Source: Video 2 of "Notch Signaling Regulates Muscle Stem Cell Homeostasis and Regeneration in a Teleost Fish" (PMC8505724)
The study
The authors injure a single trunk muscle segment (myotome) of living zebrafish larvae with a sharpened tungsten needle and study the resident muscle stem cells (muSCs), including what Notch signalling does in them.

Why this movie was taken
It is part of the basic description of the injury model, before any drug treatment. An anaesthetised, agarose-mounted 3 dpf pax7a:eGFP larva was injured (by the methods, in the 13th left ventral myotome) and imaged by multiphoton microscopy. eGFP reports pax7a-expressing muSCs. Each frame is a projection of a z-stack (1 µm slices) covering the whole injured myotome, every 10 min from 1 to 16.83 h post-injury. Single greyscale panel, presumably the eGFP channel; larvae in this experiment were also stained with Evans blue for damaged muscle, but no separate colour for it is evident. The printed clock appears to be hours:minutes post-injury (the legend says minutes). Scale bar 50 µm. The wound and the bright lower band are not labelled.

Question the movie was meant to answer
What, if anything, do pax7a:eGFP cells in and around the injured myotome do over the hours after injury?

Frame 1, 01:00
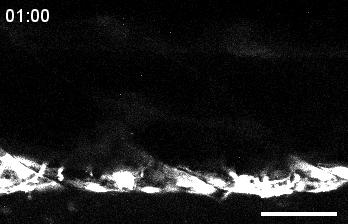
Zebrafish trunk muscle is built from repeating myotomes, blocks of multinucleate fibres anchored at connective-tissue myosepta. Its resident stem cells express pax7a and at 3 dpf sit mostly along the myosepta and myotome borders. They are not fully quiet at this age: in uninjured 3 dpf pax7a:eGFP larvae some cells already divide at the myosepta and occasionally move into the myotome (PMC4548158). Fibres cannot divide, so repair depends on these cells migrating to the lesion, proliferating, then differentiating and fusing. The needle has destroyed fibres in one ventral myotome, and the experiment asks whether eGFP-positive cells respond, when, and from where.

One hour after injury, the response is not yet visible. The muscle territory above the band holds only faint, diffuse signal, with no distinct eGFP-bright cell inside it, so few if any strongly expressing stem cells have entered. Fibres rarely carry this reporter before injury (PMC4920144), so the wound itself cannot be outlined here. The strong eGFP lies in a continuous band, probably the ventral myotome margin, where elongated and rounded bodies crowd together. Oblique cell groups recur along it about 100 µm apart, probably where vertical myosepta meet the margin. A few short processes point toward the muscle. These may be muSCs, but pax7a:GFP also strongly marks xanthophores (PMC4920144), and saturation blurs cell boundaries. Whether the processes are exploratory or simply resting shape needs later frames.

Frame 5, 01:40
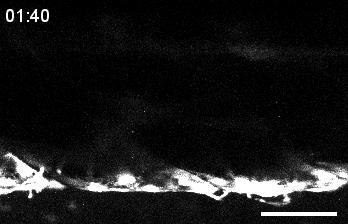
The myotome still contains no distinct eGFP-bright cell at 1 h 40 min, so any recruitment of stem cells into the muscle has yet to become visible. That lag is plausible: in larvae injured at 4 dpf, the first process extension was seen about 4 h after a small injury (PMC4548158).

The cells in the ventral band keep their places, but their outlines change gradually. Several short processes facing the muscle shorten or disappear, and one isolated piece dwindles to a dot. On the opposite side, away from the muscle, a small loop and a thin process about 25 µm long come into view. Cells remodelling their protrusions could do this within tens of minutes. However, the same trend runs along the whole band while rounded bodies and diffuse signal fade, so a slow shift of tissue through the imaged depth may explain much of it.

Either way, the muscle-facing processes noted earlier are not advancing toward the wound, which weakens the idea that they were the start of an injury response.

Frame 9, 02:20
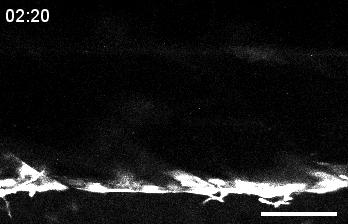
The injured muscle still has no distinct eGFP-bright cell inside it at 2 h 20 min, so recruitment is not yet visible. What is active is the edge of the ventral band facing away from the muscle, where cells are reshaping thin processes while the band itself stays put.

The arched process first joins a neighbouring stub, then its far end comes free by 2 h and shortens and thickens slightly. The small loop sends out a branch that ends in a fork, and another process appears at 2 h and reaches roughly 12 µm. Such different behaviours are hard to explain by one tissue shift, so at least some is probably real, actin-driven extension and retraction. Drift through depth may still account for the rounded body blurring away and the muscle-facing processes dimming.

These branched processes could belong to muSCs or to pax7a-expressing pigment cells. Because they point away from the muscle, they are not evidence of migration toward the wound.

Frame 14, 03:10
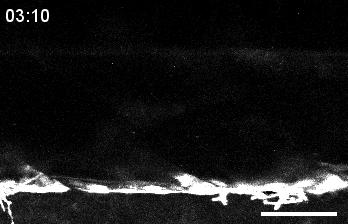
The cells along the outer edge of the ventral band are remodelling more strongly, while the injured myotome still has no distinct eGFP-bright cell at 3 h 10 min. The arched process becomes a branching network: from 2 h 40 min, arms spread to both sides and enclose dark gaps, widening it from roughly 20 to 35 µm. Nearby, the forked process fills in its loop, then pulls back its longer prong and leaves a stubby foot. At the tail or head end of the band, another process lengthens out of view and gains a branch.

Neighbouring processes growing and retracting at once, while the band holds position, strengthens the case for real cytoskeletal remodelling. Tissue drift may still add to it, since the triangular cell group facing the muscle dims steadily. The branched, flattened shapes would suit pax7a-expressing pigment cells, probably xanthophores, though muSCs remain possible. Without uninjured tissue for comparison, this activity cannot be attributed to the wound.

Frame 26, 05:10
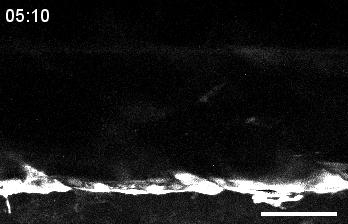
Faint, discrete signals now appear inside the muscle, the first candidates for pax7a-expressing cells responding to injury. A diffuse patch at 3 h 40 min sharpens into a small body about 40 µm from the band, and a second body, deeper in the muscle, is distinct by 4 h 10 min. The second shifts several micrometres over the next 20 to 40 minutes, then by 5 h 10 min appears as an oblique streak about 20 µm long; the first stays nearly in place from 4 h 10 min. A muSC elongating between fibres would look like this.

Neither is seen leaving the band, so they may be resident cells raising their eGFP, or cells arriving from another depth. Drift, autofluorescent debris or phagocytes remain possible.

Along the band's outer edge, the forked process regrows two legs, then is withdrawn by 4 h 30 min, while the network becomes more compact. The triangular group brightens again, so its earlier dimming was not a steady trend.

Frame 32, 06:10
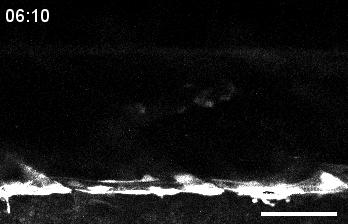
The faint signals inside the muscle are gathering into a cluster, the strongest hint so far of cells assembling in the injured myotome. The body nearer the band vanishes from its place by 5 h 20 min as a similar one appears about 15 µm away, beside the oblique streak. If this is one cell, it moved about 1.5 µm/min. The streak then gives way to rounded, changing bodies, and by 6 h 10 min irregular signals span about 30 µm, with another spot some 45 µm away. One compact body appears only at 5 h 50 min.

Such speed and turnover weaken the earlier muSC reading and fit phagocytes carrying fluorescent debris at least as well. Cells crossing the imaged depth remain possible, and none visibly leaves the band.

The outer network opens into several blunt legs by 5 h 40 min, then shortens by 6 h 10 min. On the muscle-facing side, a slender cell or process about 40 µm long becomes distinct, running along the band rather than toward the cluster.

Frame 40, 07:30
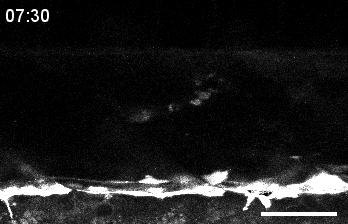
A compact cell has now become prominent on the muscle-facing edge of the band, the first new eGFP-bright body there since recording began. It is a haze at 6 h 50 min, a distinct body at 7 h, and by 7 h 30 min a bright wedge about 16 µm long, tilted into the muscle. New eGFP synthesis would be unlikely to do this in 20 to 30 minutes, so the cell more probably moved out of the band or into the imaged depth. It could be an activated muSC, but it still touches the band and has not migrated.

Inside the muscle, the cluster settles into an oblique row of small bodies spanning about 60 µm. From 6 h 50 min these mostly hold position, which softens the case for fast phagocytes. Cells aligned along damaged fibres, or lingering debris, would both fit; the signals remain far dimmer than the band.

The outer network keeps remodelling away from the muscle, and its branches resolve into two stout legs between 7 h 20 min and 7 h 30 min. The black slit within its brightest part is darker than the tissue outside, so it is probably detector overload rather than an opening between cells.

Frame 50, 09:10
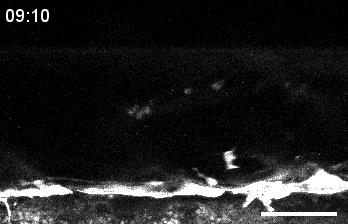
A strongly eGFP-positive cell has now left the band and entered the muscle, the clearest muSC-like response so far, and it probably divided as it did so. The wedge-shaped cell draws in its tip and becomes a smooth sphere about 10 µm across by 8 h, as cells do on entering mitosis. It stretches toward the muscle by 8 h 20 min, and by 8 h 40 min two bodies lie there, barely touching. With no chromosome marker, the second could instead be a neighbour it had been hiding.

The two then behave differently. One sends out pointed processes, detaches and reaches about 18 µm from the band by 9 h 10 min, at roughly 0.2–0.3 µm/min, a plausible crawling speed for a muSC. The other stays at the edge so far, extending a thin process into the muscle. The wound need not be the cause: uninjured larvae of this age also show pax7a:eGFP cells dividing at the myosepta and occasionally entering the myotome (PMC4548158).

The dim row deeper in the muscle thins to a patch and two spots without brightening, which favours debris or phagocytes over muSCs.

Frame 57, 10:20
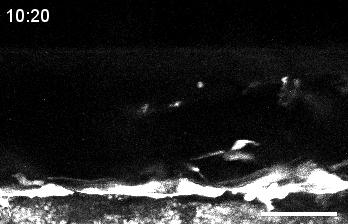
Both bodies from the probable division are now migrating into the muscle, so neither stays behind as a visible reserve. The second cell moves by leading process: its body fills the thin extension between 9:20 and 9:30, gathers at the far end by 9:40, then loses its broad contact with the band, leaving a fine tail. Its shrinkage by 10:20 may mean it is leaving the imaged depth.

The first cell extends a front and withdraws its rear, advancing about 13 µm to roughly 27 µm from the band. After 10:00 it stops and lies arched along the band's axis, perhaps guided by fibres or matrix.

Beside it, a dimmer spindle and a collinear thin process strengthen from 9:40, together spanning about 40 µm. They may be one further muSC entering the imaged depth; its origin is unseen.

Deeper in the muscle, a new irregular body with a bright upright arm emerges from haze between 9:50 and 10:20. The older spots keep changing shape, and one shifts about 7 µm in the last 10 min. This favours phagocytes over stationary debris for that spot, but the new body could be any eGFP-positive or debris-laden cell.

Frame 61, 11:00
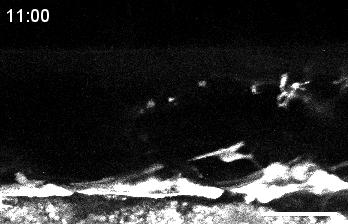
The leading muSC-like cell stops advancing and stretches out within the muscle. Its arched tip pulls back about 10 µm while its body becomes continuous with the thin process beside it, which brightens as the body narrows, giving one streak about 35 µm long by 11:00. That suggests contents flowing into an existing extension, or two overlapping cells; either way, my earlier pairing of this process with the spindle now looks less likely. The spindle sharpens in place and shows a fine tail toward the band, perhaps a trailing process. Parallel elongation would suit cells aligning along fibres or matrix, but fusion cannot be judged.

The other probable daughter fades to faint remnants by 11:00, so it may have left the imaged depth or fragmented.

On the band, two rounded bodies become distinct and a slender process extends obliquely toward the muscle, while the outer legs shorten after 10:40. Deeper, branched, changing signals brighten and sharpen. Because they and the rounded bodies sharpen together on the same side, some of this could be depth drift rather than new recruitment.

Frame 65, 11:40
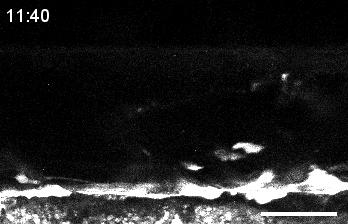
The spindle-shaped cell in the muscle rounds up as if to divide. Between 11:10 and 11:20 the long streak loses its tapering process while the spindle gathers into a bright sphere about 11 µm across. The sphere stays round through 11:30, with a thin tail toward the band like a mitotic retraction fibre. By 11:40 only a dim, uneven patch about 20 µm long remains there. Division is plausible but unproven: detachment or death could also round a cell, and no daughter pair is resolved.

The arched cell remains distinct beside it, favouring my overlapping-cells reading of the streak, and shifts its bulk to the end away from the sphere by 11:40.

A compact body about 23 µm from the sphere, near the band, is faint at 11:30 and bright at 11:40. It lies near the last remnants of the other probable daughter, so that cell probably left the imaged depth rather than fragmenting.

The deeper branched body sharpens until 11:20, when it becomes as saturated as the band. A bright, branched cell is therefore a better description of it than dim debris, though its identity is unknown. It then fades together with the band's rounded bodies, the slender process and the tissue beyond the band. This suggests depth drift, which could also explain the dimmed sphere.

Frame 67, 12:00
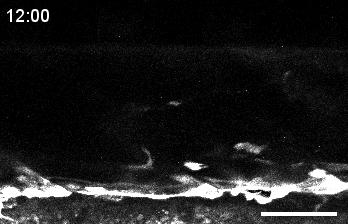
The cells in the muscle make no clear further advance, and much of this interval looks like tissue shifting in depth. The remnant of the rounded cell fades almost completely without a resolved daughter pair, so its division remains unproven. The arched cell also dims while keeping its place and shape, as do the upper deep spots, the band's muscle-facing bulge and the granular tissue beyond the band.

The compact cell near the band instead brightens to saturation, which fits the other probable daughter coming back into the imaged depth. It holds position but elongates to about 15 µm, and by 12:00 its end facing the arched cell splits into two short points. This suggests a living cell testing its surroundings with protrusions.

A thin hooked process strengthens about 30 µm away along the myotome. It could belong to a muSC or a phagocyte, since no cell body is visible. One small deeper body appears only at 12:00, so its origin is unknown. A black gap appears within the brightest outer part of the band; it is darker than the tissue outside and has speckled edges, so it is more likely detector overload than renewed remodelling.

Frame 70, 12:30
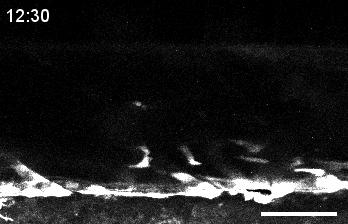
Several strongly eGFP-positive cells near the band are now extending processes, so muSC-like activity extends beyond the earlier pair. The compact cell merges its two short points into one by 12:10, while its opposite end sends a spike deeper into the muscle. By 12:30 this process is about 10 µm long and the body has shrunk, as if its contents were flowing into a new leading process, much as the probable daughter moved before. The body has not yet followed.

The hooked process thickens at its bend into a bright body, so it now looks like a cell rather than an isolated process. It may be a muSC contracting its extensions or entering the imaged depth. Farther along the band, a rounded body stretches into a straight process about 20 µm long, parallel to the band, with a small fainter body against its end.

The arched cell keeps fading in place, probably through depth drift. Between it and the band, a thin spindle roughly 20 µm long sharpens from 12:10. It lies near where the rounded cell faded, so it could be that cell, a daughter, or another cell entering the imaged depth. The triangular group on the band brightens again too, so a different depth is being sampled and some of these cells may be newly visible rather than newly arrived. The deeper spot appears about 24 µm away by 12:10, then stays put: a rapid phagocyte-like move or a different spot.

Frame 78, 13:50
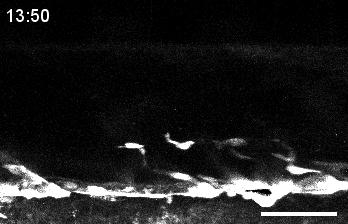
Two muSC-like cells now complete the step their processes had begun, migrating deeper into the muscle by the same sequence: leading process, body transfer, tail withdrawal. In the compact cell, signal shrinks at the base and gathers at the far end by 13:20. A bright body with two arms stands there by 13:40, about 12 µm beyond its starting place, so the body did follow. The hooked cell collects its bulk at its deeper end by 13:00, then turns along the band's axis, trailing a thinning tail. It travels roughly 13 µm in 80 min, slower than the earlier daughter.

Both bodies end about 30 µm from the band and spread parallel to it, as the arched cell did, which hints at a shared guide such as fibres, matrix or a wound edge. The arched cell itself brightens slightly and seems to shift several micrometres, so it was not lost. Farther along, the straight cell thickens into a wedge, and the small body against its end spreads into two thin limbs reaching into the muscle; whether this is a second cell or a process of the wedge is unclear. The thin spindle near the arched cell dims, and the deep spot fades out. The elongated cell at the band stays put, so tissue drift cannot explain these moves.

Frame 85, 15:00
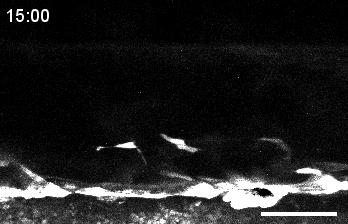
The two bright muSC-like cells have reached a shared depth in the muscle and now elongate there rather than advancing further from the band. The hooked cell pushes a thin process about 14 µm farther along the band's axis, ending in a small swelling by 15:00, while its body follows only about 4 µm and keeps its tail. The other cell draws its bent arms into an oblique spindle about 25 µm long, tapering at both ends.

The limbed body beside the wedge follows the same pattern: its oblique base thins as signal gathers in an arc whose tip lies about 30 µm from the band. This supports a shared guide or boundary at that level, though whether the wedge and arc remain connected is unclear.

The arched cell holds its place until 14:20, then is gone within 10 min, by 14:30, while its neighbours stay bright. It may have left the imaged depth, died, or diluted its eGFP by fusing with a fibre; no fibre visibly fills, so fusion is unproven.

The outer foot beside the slit spreads into a broad lobe, continuing its independent remodelling.

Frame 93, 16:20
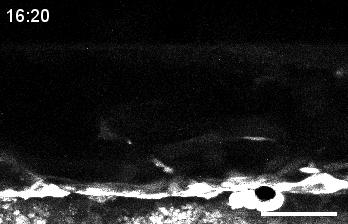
The muscle-entering group is breaking up as a visible set: two cells fade where they had settled, while a third elongates along the myotome. The hooked cell pulls in its tail and long process from 15:30 and dwindles to a dot by 16:20, with a diffuse patch beyond it. The spindle shortens to about 14 µm by 16:10, then vanishes within 10 minutes. Fusion with a fibre could dilute eGFP this quickly, and a faint line does run through the vacated level, but it was partly visible beforehand. Death or loss from the imaged depth remain possible; dimming of an oblique band process, with brightening granular tissue beyond the band, suggests some drift.

The arc loses its limb toward the band and becomes a straight streak about 20 µm long, shifting roughly 10 µm along the axis. It now looks like a separate cell that withdrew its tail. Another small cell sharpens near the band from 15:40; it coexists with the spindle, so it is not that cell retreating.

The outer lobe shortens and its black slit rounds into a hole about 13 µm wide. The hole is darker than the tissue outside and has a speckled rim, so it is more likely detector overload at the brightest eGFP than a cell or space being enclosed.

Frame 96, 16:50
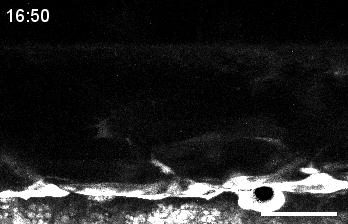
The last bright cell in the muscle thins and fades, and its drift along the myotome reverses. Its brightest part, which had been moving one way since 15:00, moves back about 8 µm in 30 min, and this end bends down toward the band. It follows a faint arc that continues on both sides, which supports a shared guide such as a fibre surface or wound edge. Because different parts of one curved cell may be entering and leaving the imaged depth, this back-and-forth is not clear evidence of crawling. Loss from that depth or eGFP dilution by fusion could explain the dimming, but no fibre visibly fills. The hooked cell's remnant also fades, while the small cell near the band stays in place as a sharper spindle.

The outer structure withdraws its side lobe by 16:30 and becomes a compact, rounded body. Its black, speckle-rimmed hole persists, as detector overload at the brightest eGFP would.

By nearly 17 h, the movie supports delayed entry and migration of muSC-like cells with one probable division, but not completed repair.

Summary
Muscle fibres cannot divide, so repair relies on pax7a-expressing muSCs, which elsewhere are known to migrate, proliferate and fuse after damage. Here the strong eGFP begins in a band, probably the ventral myotome margin, and no distinct cell lies in the muscle at 1 h. Dim bodies appear deeper from about 4 h and change shape and position; phagocytes or debris fit best, since leukocytes enter such wounds within 2 h (PMC4920144). One deep branched body is different: it brightens from 9:50, saturates by 11:20 and is lost by 11:50 in an apparent depth shift, so its identity stays open.

The first convincing muSC-like response comes at 7:00–7:30, when a bright cell emerges at the band's muscle-facing edge. It rounds up by 8:00 and probably divides by 8:40, and both products then move into the muscle. By 12:30–15:00 further cells extend a process, shift their bodies into it and withdraw their tails. Several settle about 30 µm from the band and elongate along the myotome. One vanishes at 14:30 and most others fade after 15:30, through depth drift, death or fusion. Cells on the band's outer edge, possibly xanthophores, remodel throughout; the black hole there is probably detector overload.

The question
The movie answers this partly. After a lag of roughly 7 h, a few pax7a:eGFP cells leave the band or appear next to it, enter the muscle and migrate at about 0.2–0.3 µm/min or slower. Comparing 1:00 with 10:20 and 12:30 shows the entry, 7:00–9:10 shows the emergence and probable division, and 12:30–15:00 shows the migration sequence most clearly. The timing fits injured 7 dpf larvae, where cells detach from the myoseptum from 6 h and most migration ends by 15 h (PMC10508982).

Proliferation is weakly supported: there is one probable division, and a second rounding at 11:20 gave no resolved daughters, though a thin spindle appears close by from about 12:00. Differentiation and fusion are not shown. Because the wound is unmarked, no uninjured myotome is shown and several cells have unseen origins, neither homing nor dependence on injury is established. This matters at 3 dpf, when uninjured larvae also show divisions at the myosepta and occasional entry into the myotome (PMC4548158). The study's supplementary counts do give about twice as many eGFP-positive cells in injured as in uninjured myotomes at 4 dpf (11.7 against 5.5).

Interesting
1. Migrating cells stop and turn at a similar level, and a faint arc runs there at 16:50. A surviving fibre, matrix or the wound edge may guide them; after small injuries at 4 dpf, such cells align with fibres at 9–14 h (PMC4548158). Confidence is moderate for the alignment and low for its cause. Imaging eGFP with membrane-labelled fibres and a laminin reporter would test this.

2. The first cell probably divided as it left the band, and both products migrated, so neither stayed as a visible reserve. Expansion may begin at the margin, but divisions there also occur without injury. Confidence is moderate to low. A histone reporter with clonal labelling, compared with an uninjured myotome, would confirm the division and its cause.

3. Settled cells lose their signal quickly: the arched cell goes between 14:20 and 14:30 and the spindle between 16:10 and 16:20. Fusion could dilute eGFP, but depth loss or death fits equally well, and no eGFP-positive fibres were found after small injuries in earlier work (PMC4548158). Confidence in fusion is low. A second-colour fibre membrane, a cell-death reporter and a deeper z-stack would separate these, and loss of the fusion receptor Jam2a or Jam3b (PMC3236736) should prolong the signal if fusion is responsible.

